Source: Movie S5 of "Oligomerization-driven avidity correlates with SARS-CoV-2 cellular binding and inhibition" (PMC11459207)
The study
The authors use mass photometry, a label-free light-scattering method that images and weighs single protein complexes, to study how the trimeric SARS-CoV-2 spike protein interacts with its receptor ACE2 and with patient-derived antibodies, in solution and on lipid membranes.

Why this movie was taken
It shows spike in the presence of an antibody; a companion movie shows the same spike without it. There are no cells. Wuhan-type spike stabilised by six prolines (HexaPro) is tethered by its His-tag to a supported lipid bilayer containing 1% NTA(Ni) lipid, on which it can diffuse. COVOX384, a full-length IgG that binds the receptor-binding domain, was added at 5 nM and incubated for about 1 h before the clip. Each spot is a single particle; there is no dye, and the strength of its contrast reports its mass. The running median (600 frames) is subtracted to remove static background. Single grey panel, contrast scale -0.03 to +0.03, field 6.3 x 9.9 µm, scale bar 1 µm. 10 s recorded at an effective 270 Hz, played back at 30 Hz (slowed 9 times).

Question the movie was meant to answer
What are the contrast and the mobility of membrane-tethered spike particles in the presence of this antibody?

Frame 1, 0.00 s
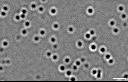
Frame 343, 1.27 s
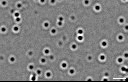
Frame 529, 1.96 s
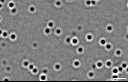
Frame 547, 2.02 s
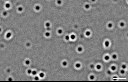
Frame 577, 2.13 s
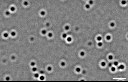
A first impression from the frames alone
Mobility falls roughly as one over the number of ladder steps. The summary's measured D falls from about 0.9 (faint) to 0.47 (common strong) to 0.34 µm²/s (next class), close to 1, 1/2, 1/3. A single compact inclusion is known to slow only weakly with radius in a membrane (Saffman-Delbruck), whereas independent lipid anchors add drag. The trend suggests, by inference, that every added trimer keeps its own anchor engaged, so linked trimers would sit side by side on the bilayer rather than being held up by antibody alone. Diffusion would then give a second count of spikes, independent of mass.

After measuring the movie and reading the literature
Linked spikes slow roughly with their number
In this movie, contrast classes matching two and three antibody-linked spikes drift on the membrane about two and three times more slowly than the single-spike class, which the source paper already plots and explains by extra lipid anchors.

Spike trimers tethered to a fluid bilayer were given an antibody that can bridge them. The first reader said that heavier particles move more slowly in near-integer steps, and proposed that every linked trimer stays anchored. The trend is real. The anchor explanation is likely but not tested here, and both are already in the source paper.

Most particles exceed the ±3% display scale, so I fitted a point-spread shape to unclipped pixels only. Contrast separates near 1.8, 4.2 and 6%, with a few particles near 8 and 9.5%. Over 144, 256 and 92 tracks the first three classes gave D = 1.03, 0.50 and 0.36 µm²/s; the last two rest on four tracks each. Of 276 longer tracks, 208 lie nearest their expected step, so mobility counts spikes for a class better than for one particle. The fitted exponent is -0.91; simulated exact 1/n particles pass through the same tracker with about the same exponent, and simulated flat, square-root and logarithmic laws are returned as themselves.

Several measurements go against a pure anchor count. Within this movie D follows 1/contrast as well as 1/n, and a free power of contrast fits better. Slopes within the two- and three-trimer classes are steep, the three-trimer class is mixed, and longer-lag pair correlation did not separate it from the two-trimer class. For anchors: the single-trimer class is a third heavier than bare spike in S4, yet only 7% slower, where 1/contrast predicts 25% (two different movies). In the ACE2 movie S3, particles of like contrast show two mobilities. A compact inclusion would slow far less. What is seen is the mobility of contrast classes; lipids per trimer and side-by-side geometry are not seen, and no Fab or altered-anchor movie exists among those supplied.

S3 also has slow heavy classes; the ligand-free S2 and S4 are dominated by fast single trimers.

The paper plots D against the reciprocal of trimer number with a line through the origin (Fig. 2H; Fig. S6) and explains it by a digital increase in bound lipids. This movie's condition is Fig. 4F; COVOX384 mass assignments are in Fig. S14. The same inverse law was reported earlier for dynamin oligomers (PMC8490153). The finding is ordinary: correct in outline and already published.

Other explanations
1. Drag set by total mass or protein size, D about 1/contrast: not excluded within S5. Disfavoured by S4 against S5 (0.93 measured, 0.75 predicted) and by the two mobilities at like contrast in S3. About 12%, or a partial contribution.
2. Compact inclusion (Saffman-Delbrück, weak slowing): a simulated weak-log input is recovered as 0.99/0.93/0.87/0.86, far from the data. About 1%.
3. Added membrane drag not from the His-tag anchors (for example antibody touching the bilayer): not separable here. About 5%.
4. Tracking or clipping artefact: simulated flat D stays flat, and one-step pair correlation agrees; the longer-lag pair correlation for class 3 does not. About 2%.

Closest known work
Nearest: PMC11459207 (source, opened): same observation, scaling and explanation (Fig. 2H, Fig. S6).
PMC8490153 (Foley 2021, passages opened): dynamin oligomers show a 'reproducible inverse proportionality of the diffusion coefficient with the number of oligomeric subunits', ascribed to membrane contact growing linearly. Same law, different protein.
PMC8490154 (MinDE) and PMC6023006 (hydrodynamic models): openings only, scaling not checked.
Left as new: nothing in the main claim. Only the side-by-side geometry goes beyond the passages read, and it is untested.

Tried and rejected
Naive peak contrast, because of clipping. Pair correlation for low-contrast classes in S2-S4, because match fractions were low (0.23-0.65 for the better-behaved classes) and one class gave an impossible 1.24-1.38. A two-mobility split of the S5 two-trimer class: not supported (BIC -1.1). A decisive 1/n against 1/contrast test within S5: run, inconclusive, slightly against 1/n. Claiming exact integer steps at 8 and 9.5%: dropped, four tracks each, with D from 0.19 to 0.38. First simulation crashed on an empty class and was rerun; two localisation runs failed and were redone.

